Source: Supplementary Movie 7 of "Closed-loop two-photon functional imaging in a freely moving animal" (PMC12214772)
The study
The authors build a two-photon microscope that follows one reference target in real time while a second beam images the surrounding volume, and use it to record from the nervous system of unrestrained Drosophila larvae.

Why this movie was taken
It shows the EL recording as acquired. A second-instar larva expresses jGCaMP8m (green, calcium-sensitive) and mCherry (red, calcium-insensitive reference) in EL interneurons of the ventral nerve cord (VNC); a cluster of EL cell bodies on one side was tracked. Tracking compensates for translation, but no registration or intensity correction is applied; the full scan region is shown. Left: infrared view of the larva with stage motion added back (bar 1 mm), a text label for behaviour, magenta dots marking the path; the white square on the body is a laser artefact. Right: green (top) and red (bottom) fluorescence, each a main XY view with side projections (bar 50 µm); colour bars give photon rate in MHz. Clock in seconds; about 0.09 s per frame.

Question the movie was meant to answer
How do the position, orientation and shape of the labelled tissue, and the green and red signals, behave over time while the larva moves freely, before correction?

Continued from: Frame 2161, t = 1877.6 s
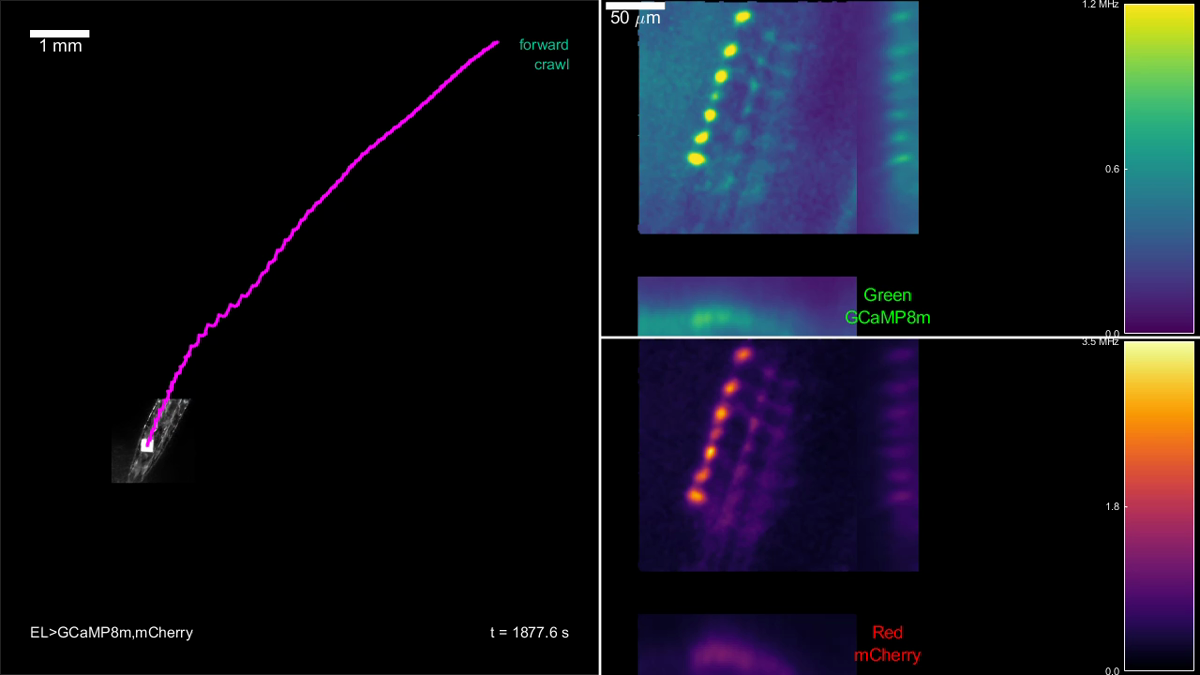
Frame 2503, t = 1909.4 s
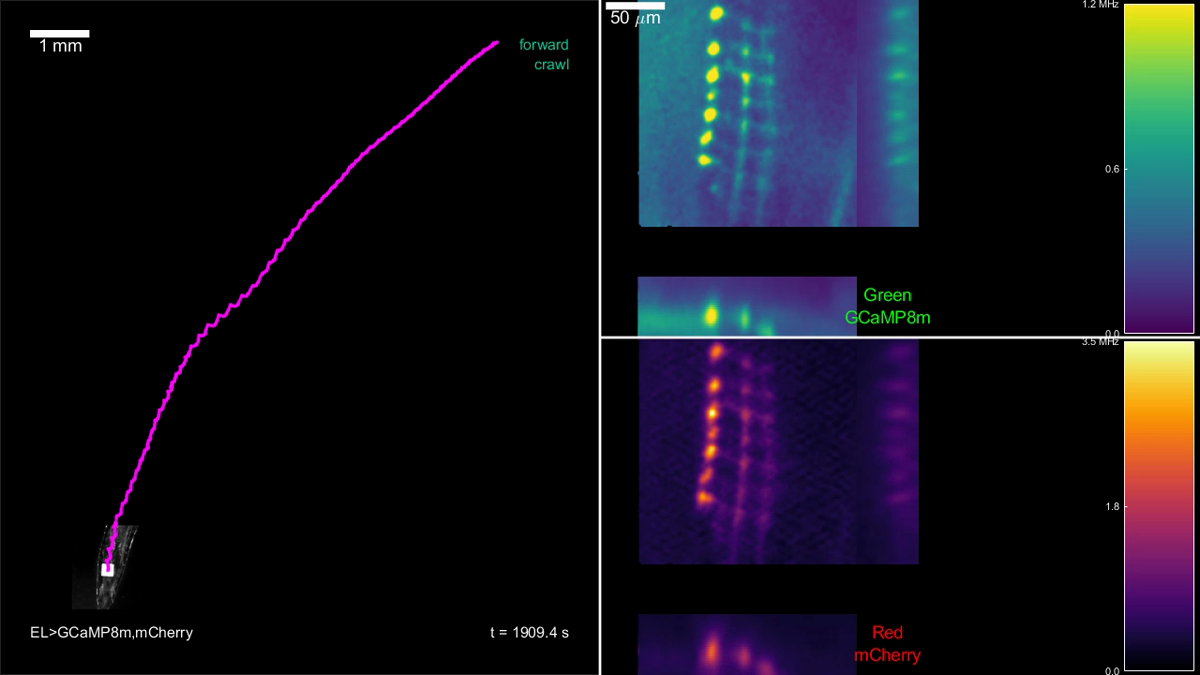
The larva keeps crawling forward and steers, and EL waves accompany the strides until a pause breaks both. It gains about 2.2 mm headward in 32 s, fastest around 1891–1895 s. After a brief stop near 1878.5 s, tail-side jGCaMP8m peaks at about 1879.8, 1882.1, 1884.7, 1887.3, 1889.8, 1891.8 and 1893.8 s, with intervals shortening to 2 s as the larva speeds up. Each peak exceeds mCherry, which also rises by 10–30%, so movement adds to calcium.

From about 1895 to 1899.5 s no clear wave crosses the cord. The larva stops, the front of its body is drawn in at about 1897 s, and far-side head-end neuropil brightens strongly in both channels, so the cord rolls or shifts in depth. During this pause the soma row turns by about 8°, so much of the turn is made outside the regular strides. Waves then resume at about 1900.9, 1903.9, 1906.3 and 1908.9 s, and the row turns another 5°. Its length swings by about 3% either way with the strides, so rotation dominates.

The cross-cord projection sharpens in both channels mainly because the row now lies almost along the projection direction, not because the somata fired. The labelled columns still step in depth away from the somata.

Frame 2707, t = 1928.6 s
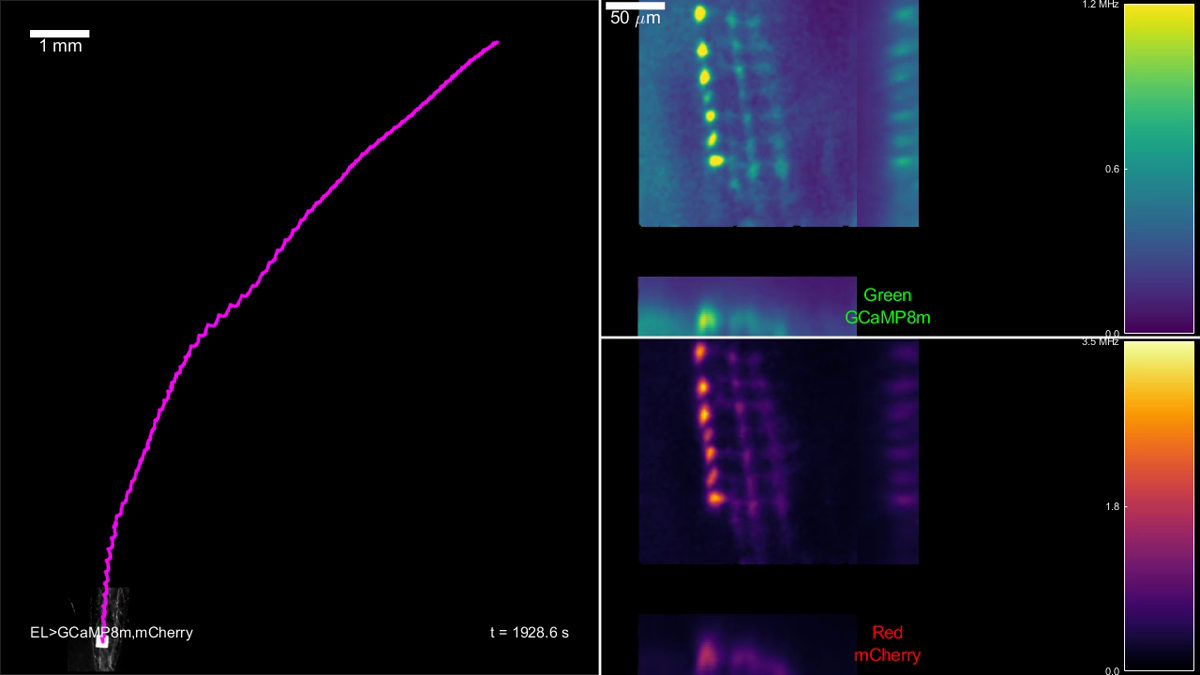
The larva keeps crawling forward, gaining about 1.2 mm headward at roughly 0.06 mm/s, and EL neurons fire in six more tail-to-head waves. Tail-side jGCaMP8m peaks at about 1911.9, 1914.6, 1917.3, 1921.5, 1924.0 and 1926.9 s at about 1.4–1.7 times its usual level. It is dim between peaks, when head-end neuropil brightens, as it is now. The activity has therefore not subsided; the present view falls between two tail-side peaks. mCherry rises by about 10–30% at the same peaks, so movement contributes to their size.

The one longer interval, about 4 s, contains a near-stop around 1920 s. Head-end neuropil then brightens in both channels, which is roll or depth rather than firing.

The nerve cord turns with the body: the EL soma row rotates by about 11° in both channels, in small steps with brief reversals, as if stride-linked sway rides on a sustained steer. Row length swings by about 3% either way with the waves, so rotation dominates over lasting stretch.

The cross-cord soma spot is compact near 1916–1919 s, when the row lies along the projection direction, then smears by 1928.6 s as it tilts past it. The tracked somata stay bright throughout, so this dimming is geometric, not a loss of activity.

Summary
EL interneurons repeat segmentally along the ventral nerve cord. In other work, late-born ELs relay proprioceptive input and help keep left and right crawling symmetrical, so forward waves should recruit them tail to head. Here that is what happens. The larva crawled forward (1675.1–1928.6 s), covering about 12 mm at uneven speed, fastest around 1828–1832 s, with brief near-stops, for example near 1721, 1858 and 1897 s. The soma row rotated by nearly 60° as the path curved. It shortened and re-extended by about 3–5% in almost every stride, between roughly 92 and 101 µm, and ended within a few percent of its starting length.

In the neuropil, jGCaMP8m rose first facing the penultimate to fourth clusters from the tail, then in the fifth, then at the head end 1–2 s later. This sequence recurred about 70 times and is clearest at 1676.5–1678.8, 1714.0–1716.3 and 1843.7–1845.7 s. The interval between waves was about 6 s at the slow start, 3–4 s in steady crawling, 2 s in the sprint and 2–3 s in most of the later crawling. Roll and depth shifts repeatedly hid or revealed far-side neuropil in both channels.

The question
The movie answers this clearly for tissue motion and largely for the neuropil signals. The tracked somata stay in the volume while the row turns from oblique (1675.1, 1779.6 s) through steeper (1841.5 s) to slightly past upright (1928.6 s), with the seven-cluster order kept. Translation is therefore largely removed, but rotation, stride-locked length changes and roll or depth shifts remain. mCherry varies with focus and position and rises by 10–30% at many wave peaks, so part of the jGCaMP8m rise is motion. The tail-side jGCaMP8m swing, about 50% either way, is several times larger and travels along the cord, while mCherry does not show that travel, so most of it reports calcium. Brightening during near-stops, as at 1721 or 1920 s, appears in both channels and is not firing. Somata are at the display ceiling and cannot be judged. Registration and ratiometric correction are still needed for amplitudes.

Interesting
1. Tail-side segments, facing the penultimate to fourth clusters, swing more than the headward ones, and the tailmost joins only weakly. They could receive stronger proprioceptive drive or simply be better labelled or in better focus. Confidence is high for the waves, low for the segment difference. Registered green/red ratios for every segment, and silencing of proprioceptors, would test this.

2. Wave rate rises with speed, while the tail-to-head time shortens much less (about 1.9 s to 1.2–1.4 s). Other work finds that larvae change frequency mostly through the time between waves (PMC10409504). The cord is shortest 0.5–1 s after the tail-side peak and surges forward as activity reaches the head, probably because body-wall contraction loads it. Confidence is high for the phase relation, moderate for the cause. Body-wall markers imaged at full frame rate could establish it.

3. The larva curves persistently while labelled as crawling forward, and part of the turning comes in steps near stops when the front of the body is drawn in (1721, 1897 s). Head sweeps, a small left–right bias in contraction, or substrate effects could steer it. Confidence is high for curvature, moderate for the link to stops, very low for EL involvement. Bilateral recording during turns in both directions, and unilateral EL silencing, would test it.

